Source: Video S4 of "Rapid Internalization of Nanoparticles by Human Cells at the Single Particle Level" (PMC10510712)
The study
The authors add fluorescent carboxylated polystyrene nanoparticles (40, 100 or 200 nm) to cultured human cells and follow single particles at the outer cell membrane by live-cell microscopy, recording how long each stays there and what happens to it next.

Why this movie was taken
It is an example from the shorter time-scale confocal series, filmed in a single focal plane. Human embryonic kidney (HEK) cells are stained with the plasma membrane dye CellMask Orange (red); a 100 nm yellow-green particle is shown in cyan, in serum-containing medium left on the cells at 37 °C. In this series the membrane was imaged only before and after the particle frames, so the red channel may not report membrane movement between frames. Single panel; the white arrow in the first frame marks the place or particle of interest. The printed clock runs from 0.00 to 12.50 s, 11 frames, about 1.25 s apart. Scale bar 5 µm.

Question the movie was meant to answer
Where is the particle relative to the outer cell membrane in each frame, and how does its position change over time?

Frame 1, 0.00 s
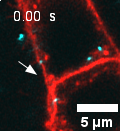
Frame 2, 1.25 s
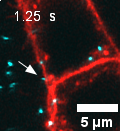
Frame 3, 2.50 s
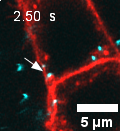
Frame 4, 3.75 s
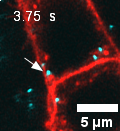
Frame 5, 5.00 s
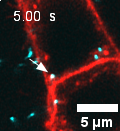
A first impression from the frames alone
Two particles seem to use one lane, roughly 0.7 µm from the border, and move along it in the same direction. In the frames, the lower of the right-hand pair advances away from the three-way junction in every step from 0.00 to 6.25 s, roughly parallel to the border at an offset of about 0.7 µm (read by eye). The arrowed particle travels the same way, closer to the border. Its 11.25 s step puts it at about the same offset, so a line from there parallel to the border passes close to where the other particle began. The nearby third particle barely moves, and the lower thick-border particle reverses, so stage drift does not explain this. Inference: the upper cell may have an elongated guide there, such as the foot of a membrane fold, a sub-border actin cable or a microtubule bundle, on its surface or inside it. The notes saw the shared direction but not the shared offset. Two tracks can agree by chance.

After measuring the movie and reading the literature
Two particles drift alike, but share no lane
In one movie, two plastic nanoparticles beside the same cell border both move away from a three-cell corner, but at different distances from that border and over different stretches, so a shared track is not shown.

The reader proposed that two 100 nm particles in the upper HEK cell use one lane about 0.7 µm from the cell border. The test that matters most, equal distance from the border, comes out against it: only 1 of 6 positions of the arrowed particle (A) lies in the band used by the other (P). The tests that could settle it (labelled cytoskeleton, 3D, many tracks, inhibitors) cannot be run on this movie.

The motion itself is there. P moves away from the three-way junction in all five steps to 6.25 s, 1.43 µm net, while its neighbour shifts 0.10 µm and the particle below goes out and back. The stage is not drifting. A also moves away from the corner.

They do not share a path. P closes on the border from 0.84 to 0.61 µm. A runs at 0.30-0.44 µm in frames 6-9 and reaches 0.84 µm only at 11.25 s, in a step that leaves the border steeply. The line from that point to P's start, noticed by the reader, is accurate to 0.01 µm, which counts for the idea. But a random step of that length would come within a pixel of the offset 35% of the time, and P's own line run back misses by 0.34 µm. The tracks cover different stretches, and the raised membrane stain at P's end does not continue to A.

How P is moved is open. Its straightness is improbable for free diffusion (7e-5). Yet in a narrow strip along the border five steps one way occur in 6% of passive walks, and the lower particle has a similar straight stretch before reversing. Against a passive strip, P is straighter than all but the narrowest simulated strip allows. In Video S1 the dark domain, probably the nucleus, begins 0.5-0.85 µm from the membrane; this cell has no nuclear marker.

One caution applies to every distance. The red image is a single still, and Fig 3c shows the same event over a different membrane picture in which red bodies sit elsewhere (by eye).

Of five other movies none shows a shared lane, and only two are fast enough to try. The paper follows A alone (Fig 3c crops P out) and shows another particle gliding along a membrane. Microtubule-driven runs of internalised 100 nm particles are published (PMC9035719). What is left is one straight run of unknown cause in one cell.

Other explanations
1. Thin-strip confinement (about 18% as the common cause of border-parallel motion in both; compatible with independence). In S1 the edge of the dark domain, probably the nucleus, lies about 4-7 px (0.5-0.85 µm) from the membrane. FOR: one-way motion of P in a strip has 6% chance. AGAINST: with P's straightness of 0.992 a passive strip walk reaches it in 1-2% only for a 0.1 µm strip, and in about 0.1% or less for 0.25 µm and wider, while P's offset spans 0.23 µm; no nuclear boundary visible in the S4 cyan background.
2. Common cable, microtubule bundle or fold foot, as proposed (about 6%). FOR: same direction, straightness of P, one-point match. AGAINST: 1 of 6 positions shared, no overlap, no continuous red strip; nothing labelled.
3. Outer-surface motion along the membrane as the full account (about 4%). The paper has such a particle (Fig 4c,d). Fits A in frames 6-9; P lies 0.6-0.8 µm from the border. The caption calls A internalised.
4. Drift, repeated frames or tracking noise (about 2%). AGAINST: U still, L reverses; cyan frames differ.

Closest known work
NEAREST: PMC10510712 (source, opened): movement along the membrane (Fig 4c,d) and intracellular bursts (Fig 5c), single particles. Left as new: only the undescribed 1.43 µm run of P, n = 1.
PMC9035719 (opened): 100 nm fluorescent particles in A549 endocytic vesicles; directed microtubule motion, more at the periphery. Same: directed runs of internalised 100 nm particles. Differs: 3D tracking after 4 h, microtubule role tested.
PMC2518865 (opened): HPV-16 in directed runs on actin-rich protrusions. Differs: virus, outer surface, HeLa.
PMC8781846 (opened): silica nanoparticles in endosomes on microtubule 'highways'. Same: common tracks. Differs: tracks stained.
PMC3637372 (opened): uptake of carboxylated polystyrene within seconds; no lane found in the passages read.
PMC2777510 (abstract only): virus drift and diffusion on membranes.

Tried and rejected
Drift: rejected from U and L; red registration is uninformative because the image is frozen. Shared offset: 1 of 6. Visible red rail: raised red only at P's end. My own first reading of P as a proven active run: weakened, since a strip-confined walk goes one way 6% of the time and L has an equally straight 4-step stretch. Cyan streaks in frames 10-11 as later lane traffic: frame 11 peaks lie 1.4-2.0 µm from the border; frame 10 weak spots (0.37, 0.74 µm) cannot be linked to either track. S6 as a repeat: its second particle stays within about 1.5 px in 4 frames and the arrowed one crosses the border. S5: no run along the border by eye. S4 nuclear edge from cyan background: no clear step.

